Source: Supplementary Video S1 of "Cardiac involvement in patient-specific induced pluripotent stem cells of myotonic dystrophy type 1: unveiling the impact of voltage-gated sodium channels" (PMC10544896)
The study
The authors make ventricular and atrial cardiomyocytes from induced pluripotent stem cells of two men with myotonic dystrophy type 1 (DM1) and one healthy man, and compare their electrical activity, conduction and calcium handling.

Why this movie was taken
It is part of the optical mapping of electrical activity at tissue level. It should show a day-30 ventricular monolayer of line DM1-1290 (1291 CTG repeats in DMPK), grown on a 12-mm coverslip, at 37 °C, with activity described as spontaneous. Voltage was read with the dye RH 237; Rhod-2 (calcium) was also loaded. Colour is the phase of the action potential cycle at each pixel; no colour key is given. Single panel: colour map over a greyscale camera image. Recorded at 500 frames per second; the printed clock runs from 0 to 1.998 s (camera frames 1 to 1000 of 5481). No scale bar.

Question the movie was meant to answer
How is electrical activity organised across the monolayer, and how does it change over time?

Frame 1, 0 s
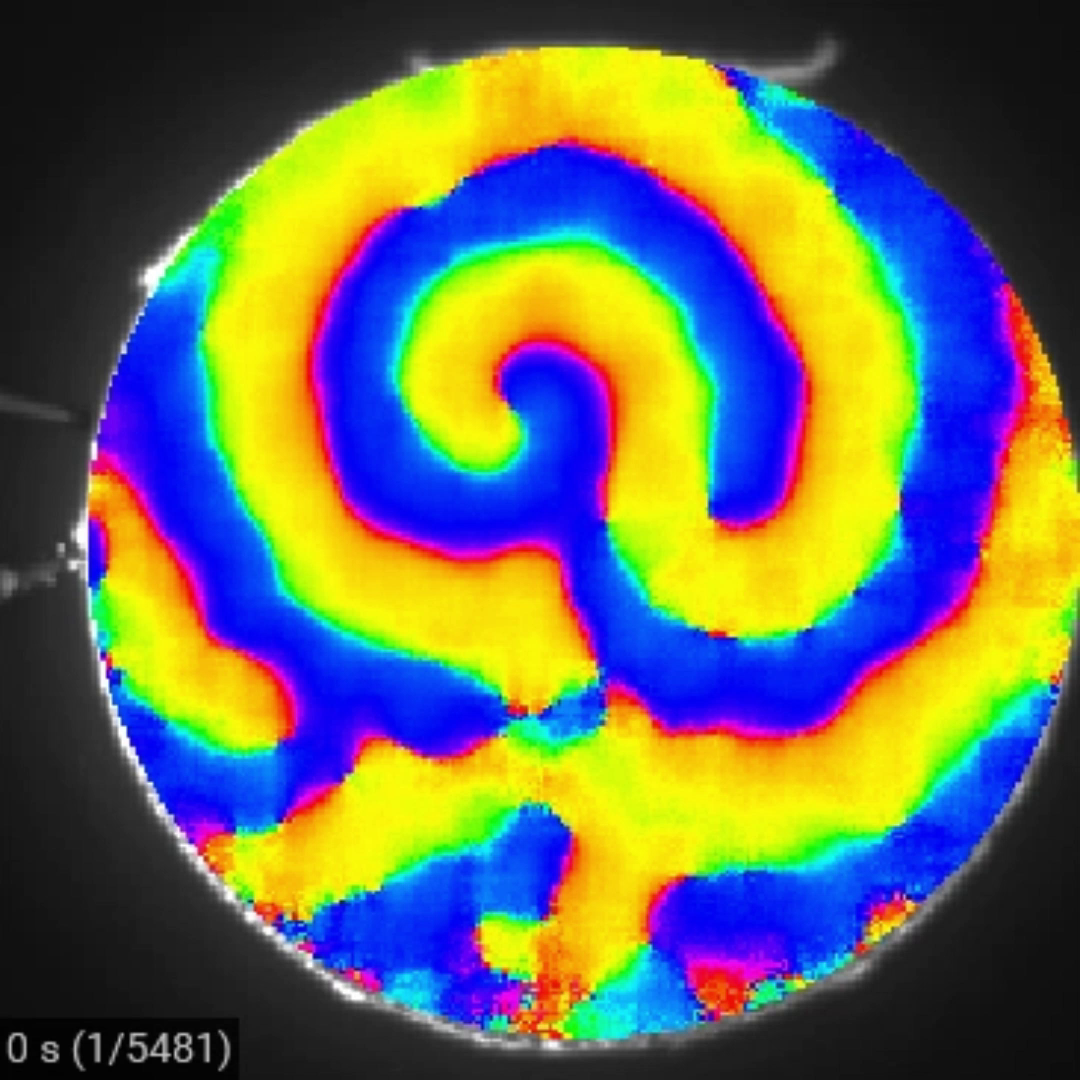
This is a sheet of human iPSC-derived ventricular cardiomyocytes carrying the DM1 repeat expansion. Normally each cell fires when inward current, mainly sodium, depolarises its membrane; calcium entry triggers contraction, and potassium currents repolarise it. Gap junctions pass the depolarisation to neighbours, so a beat crosses the sheet as one wave, and refractory tissue behind it blocks re-excitation. In other work, expanded DMPK RNA sequesters MBNL splicing factors and alters transcripts including SCN5A, the cardiac sodium channel gene. The recording asks how this tissue organises its own activity; RH 237 reports voltage, here converted to position in the action potential cycle.

The sheet is already out of synchrony, with all phases present at once. In the upper central region the bands curl inward and end freely near a point where all phases meet, instead of closing into rings as around a focal pacemaker. That suggests a spiral, re-entrant wave, with further turns nested outside it. Other band ends just below the spiral and in the lower half suggest additional wavebreaks, perhaps where conduction is slow or blocked. Phase is unreliable along the speckled lower rim. One frame cannot show rotation direction or persistence, nor can it attribute the pattern to DM1 without the control.

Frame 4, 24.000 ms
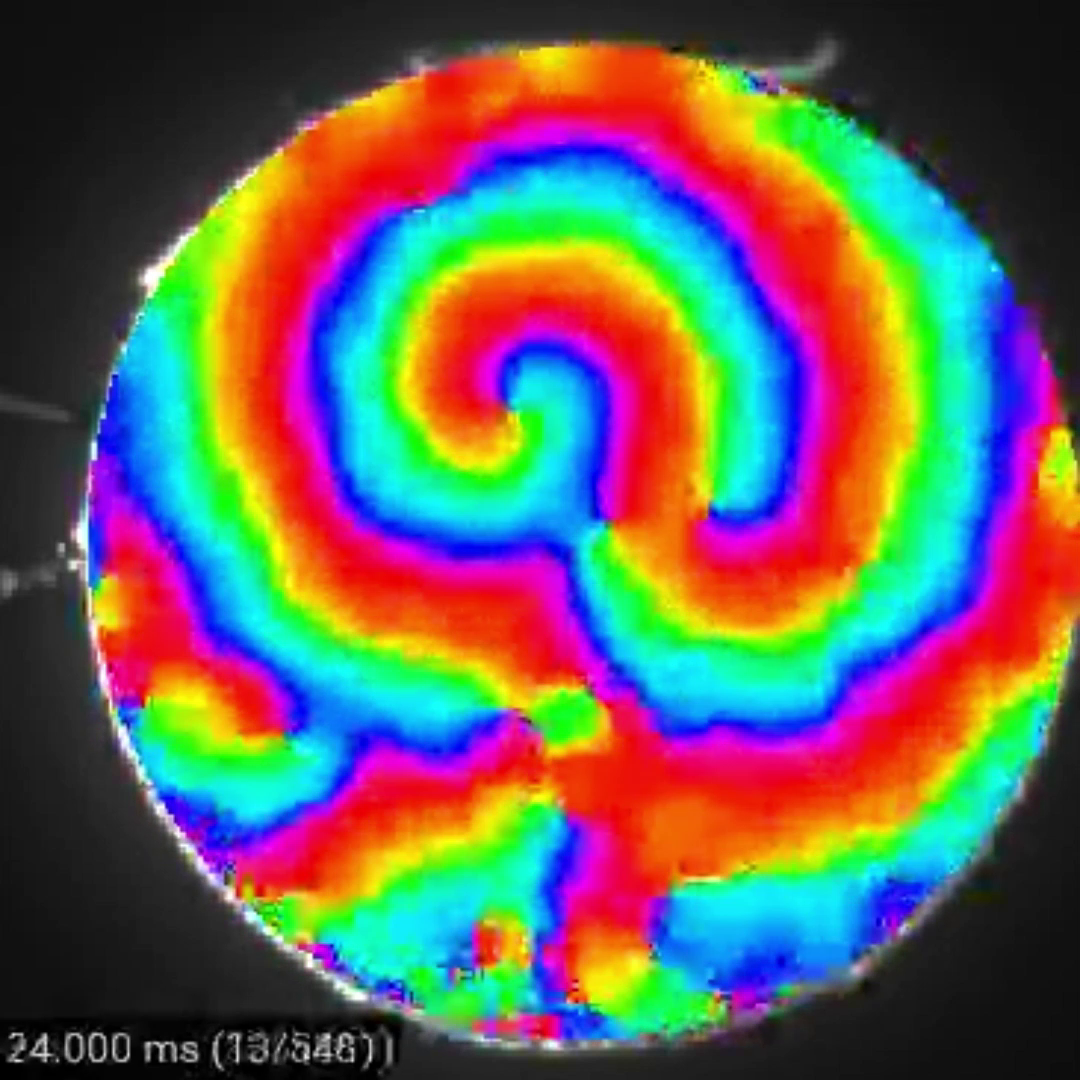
The re-entrant pattern holds over these 24 ms while the cells step forward in their cycles, as expected if 24 ms is only a small part of one turn. The spiral's core has stayed where it was, so a lasting pivot looks more likely, though a full rotation is still unseen.

Cells that shared almost one phase across each broad band now grade smoothly through the cycle, while most band borders stay put. That is probably phase calculation settling at the start of the record, so 0 s should not be read as tissue in two discrete states. If the order of phase changes is nonetheless real, activity is spreading outward from the core, which would make the spiral turn counterclockwise; later frames must test this.

The wavebreaks below the spiral also persist. A small group of cells there remains out of step with its surroundings, perhaps because of poor coupling or slow recovery, or a weak dye signal.

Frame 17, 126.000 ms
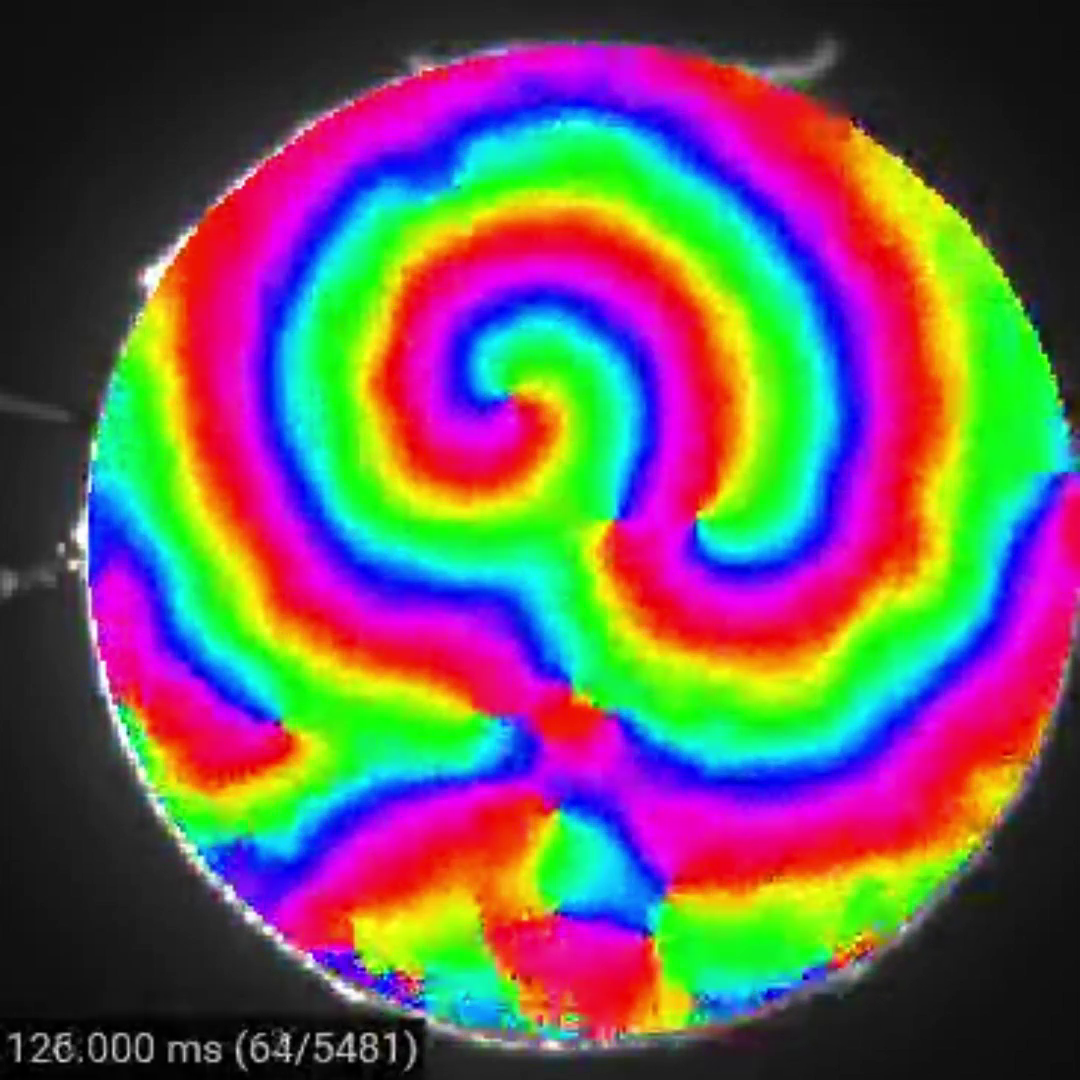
The sheet is now visibly driven by re-entry: the spiral has turned about a quarter of the way counterclockwise around a nearly fixed core, and its arms have moved outward on all sides. This supports the earlier tentative direction. One turn would take roughly 0.35–0.4 s if the pace holds. With no key, I can't say which band is the upstroke.

The two wavebreaks just below the core turn the opposite way, clockwise. The inner front runs from the core to the nearer one, so this pair resembles figure-of-eight re-entry. Each pivot probably persists because cells there recover just as activity returns, with slow or weakly coupled tissue possibly anchoring it.

The out-of-step cells below have advanced by about a third of a cycle, slightly more than the sheet, so they are not inactive. They now match the tissue to their lower left, but abrupt phase steps remain along their upper and right edges. Near the lower rim, a local front moves sideways and abrupt phase steps remain between neighbouring patches, suggesting local block or poor coupling, although the signal is less reliable there.

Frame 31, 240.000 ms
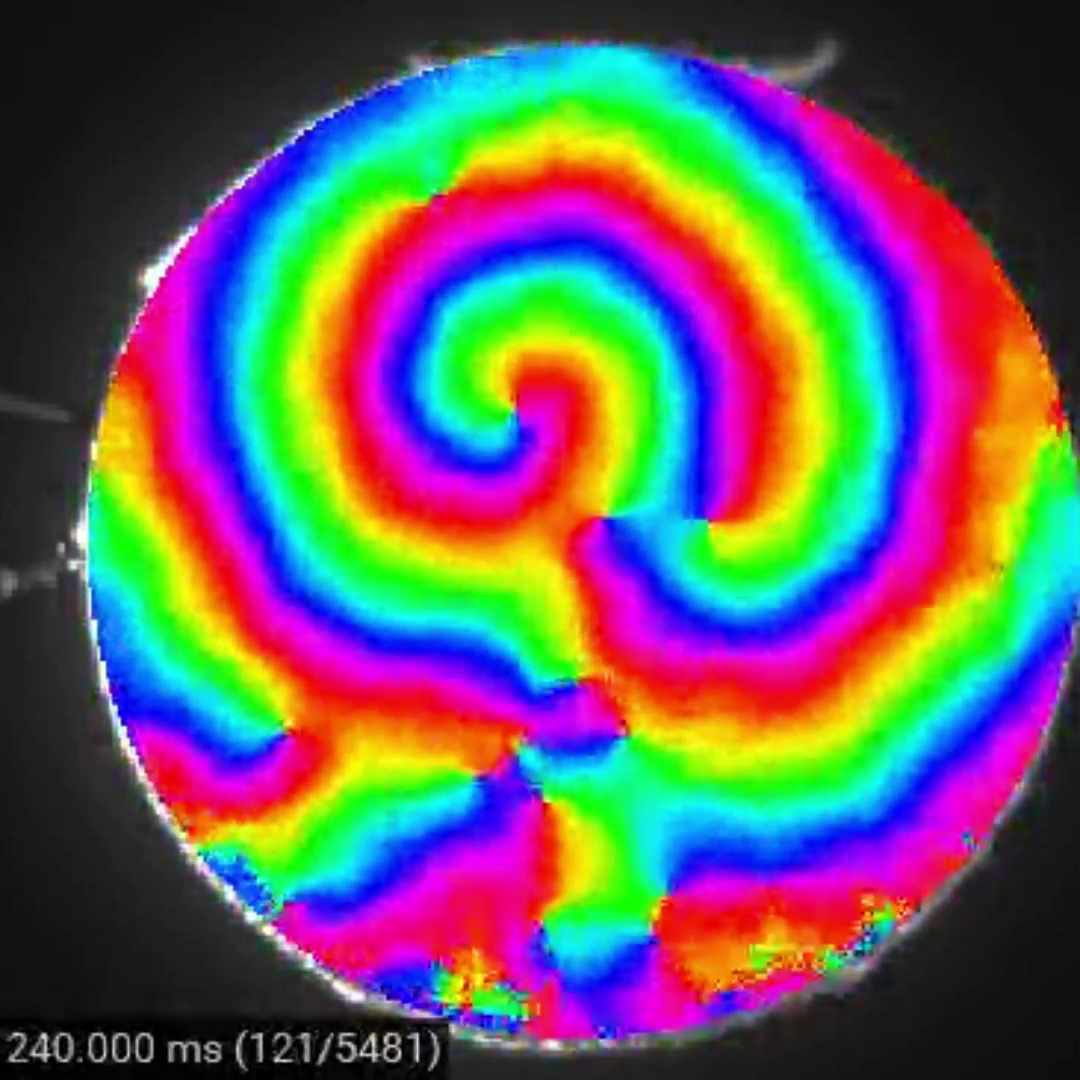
Re-entry continues to drive the sheet. The spiral has turned counterclockwise by roughly another quarter to a third and its arms have moved outward, keeping a cycle near 0.4 s and taking the recording past half a turn. If the disc is the full 12-mm coverslip, fronts travel at only about 6 mm/s, roughly a tenth of the 7–9 cm/s measured at 1 Hz pacing in DM1 and control monolayers in other work (PMC7844414). Reduced excitability at this fast rate or weak coupling could explain this, but the movie cannot separate them.

Just below the core, fronts have exchanged ends: the inner front has crossed to the farther clockwise break, while the outer arm now ends at the nearer one. Phase changes smoothly across the tissue between the breaks, so they look like two pivots turning the same way rather than the ends of one line of block.

A counterclockwise pivot at lower left also stays put, suggesting fixed tissue heterogeneity. The out-of-step cells advance by only about a fifth of a cycle, losing their small lead, and sharp phase steps persist around them.

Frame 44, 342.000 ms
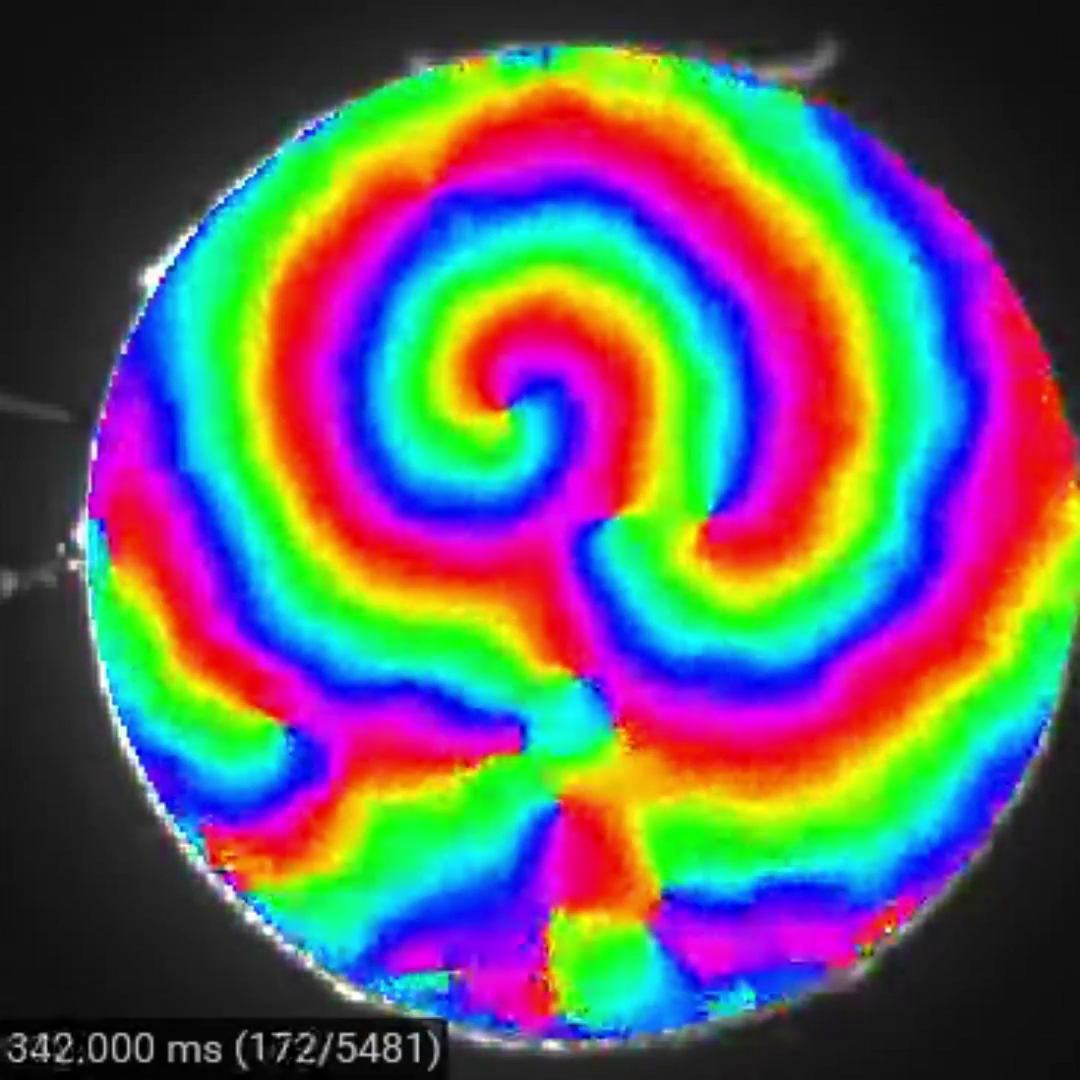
Re-entry still sets the sheet's rhythm. The spiral has made about another quarter turn counterclockwise and its arms have moved outward, with little drift of the core, so it is now close to one full turn, and a cycle of about 0.4 s still holds. The same tissue at the core is being re-excited each time it recovers; no separate pacemaker is needed to explain this.

Both breaks below the core also stay put, with fronts sweeping clockwise around them. The cells between them advance together, without an abrupt phase step, which again fits two pivots turning the same way.

The out-of-step cells have advanced by about a third of a cycle, close to the pace of the sheet, and now blend with the tissue just below while steps remain on their other sides. They are active but offset, probably through uneven coupling or delayed entry of the wave. Patches nearer the lower rim also advance within nearly fixed borders, suggesting a lasting local difference in the tissue.

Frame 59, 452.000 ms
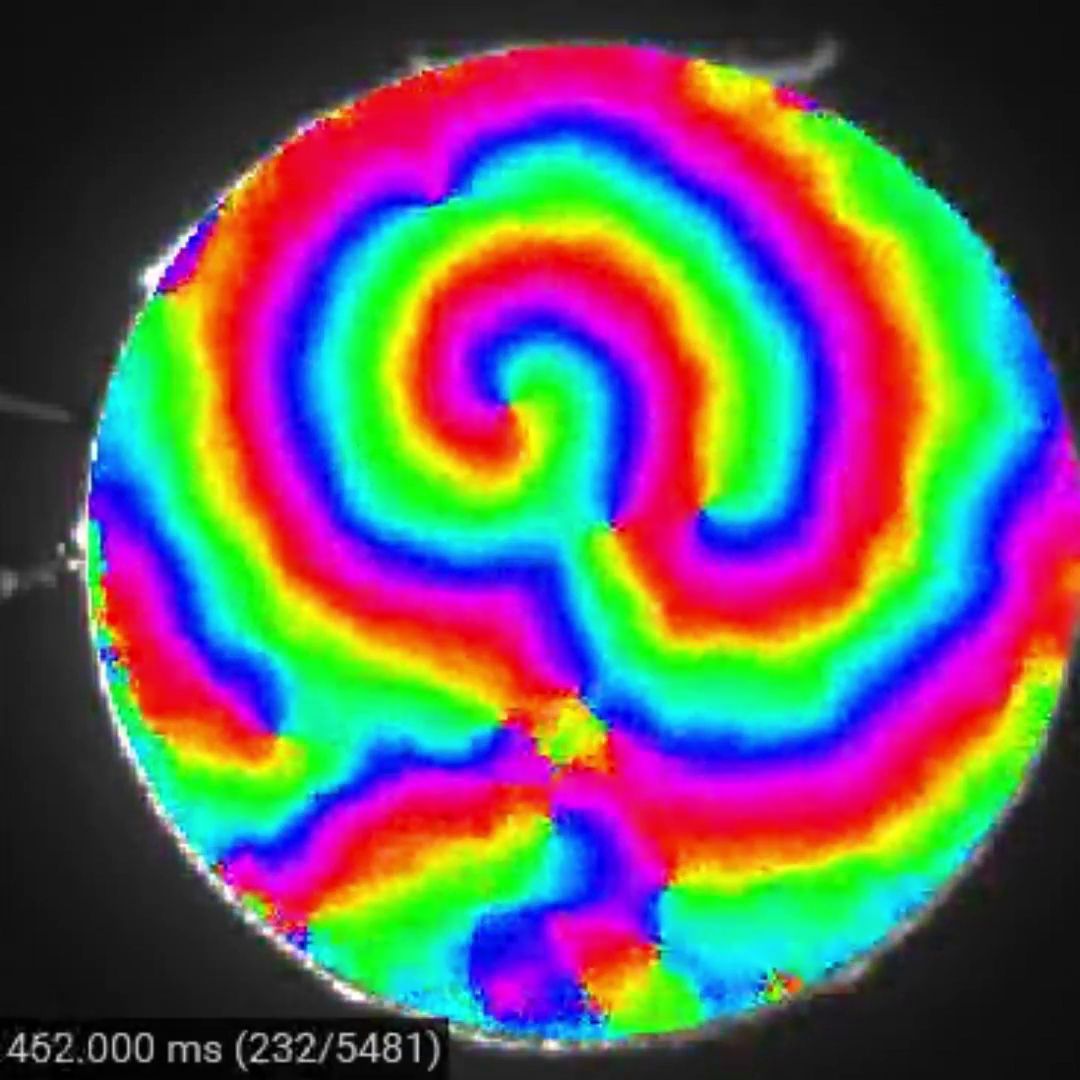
Re-entry has now carried activity through at least one full turn: the spiral has rotated counterclockwise by roughly another third around an almost unmoved core. Summed over the notes, this supports a cycle near 0.4 s. The camera counter, 232, puts this frame at 462 ms rather than 452, so the interval is 120 ms.

The clockwise breaks also persist, and fronts exchange partners again. The arm leaving the core meets the front circling the nearer break; its inner part now ends there, while its outer part joins that front and runs down the sheet. The lower-left pivot similarly meets an arm of the main spiral and separates again. Such collisions probably keep the pivots in step.

The out-of-step cells advance about a third of a cycle, but their link to the tissue below, noted earlier, was temporary. Bridges beneath them switch within milliseconds, too fast for this tissue's conduction, so weak signal probably blurs coupling there.

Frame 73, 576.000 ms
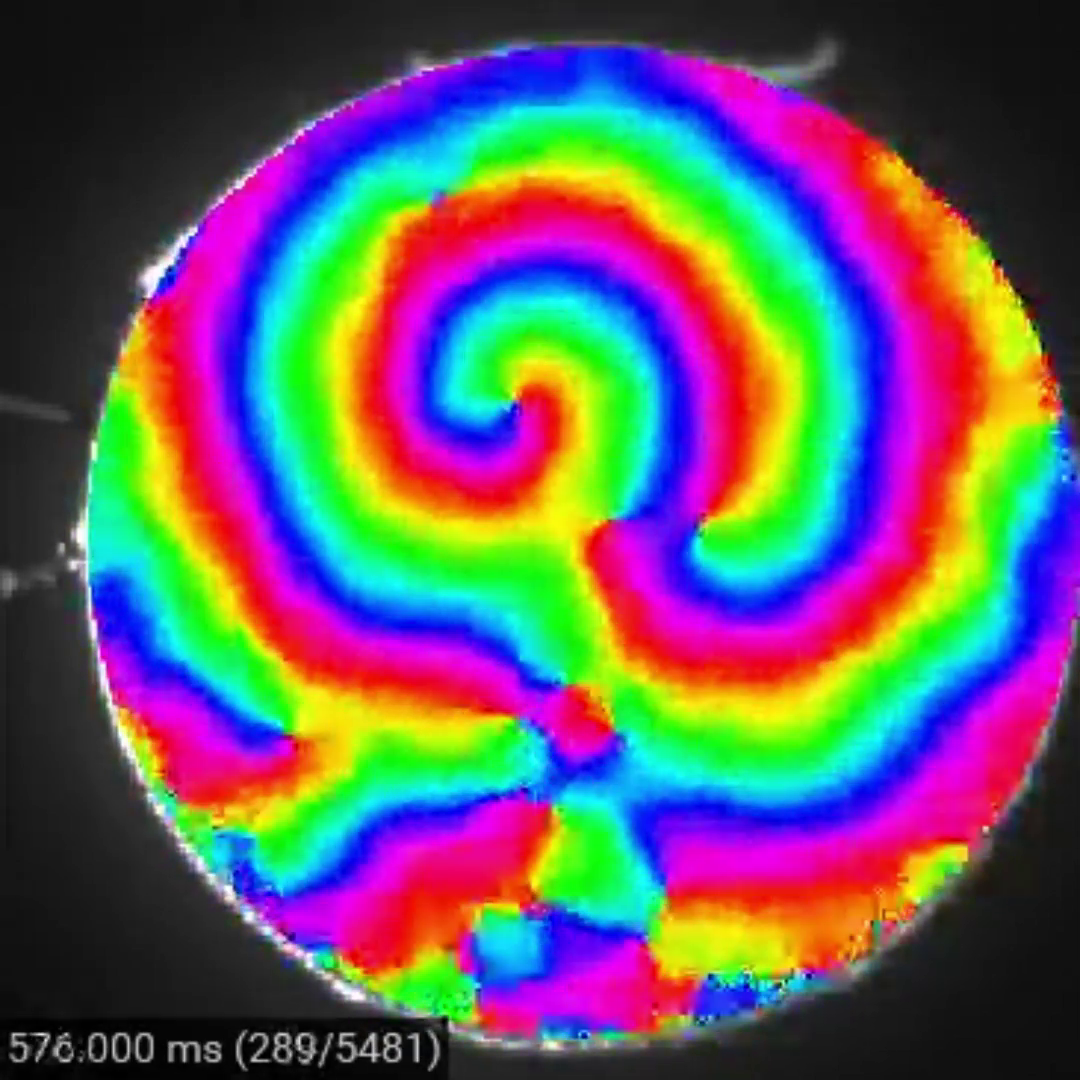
Re-entry keeps driving the sheet at a steady rate: in the 114 ms since the corrected 462 ms, the spiral has turned counterclockwise by slightly over a quarter around an unmoved core, for about one and a half turns in all. If the disc is 12 mm wide, successive fronts lie about 2.5 mm apart. This short wavelength, set by slow conduction, probably lets several pivots coexist in one sheet.

Fronts exchange partners again: the arm that ended at the nearer clockwise break now passes between both breaks and joins the front circling the farther one. The lower-left pivot also meets an arm of the main spiral again.

Above and left of the core, a passing front kinks at a fixed spot, then smooths beyond it. Cells there probably conduct poorly but do not support a pivot.

The out-of-step cells advance gradually by about a quarter cycle, briefly matching the front from the upper left before separating, so they remain active but offset.

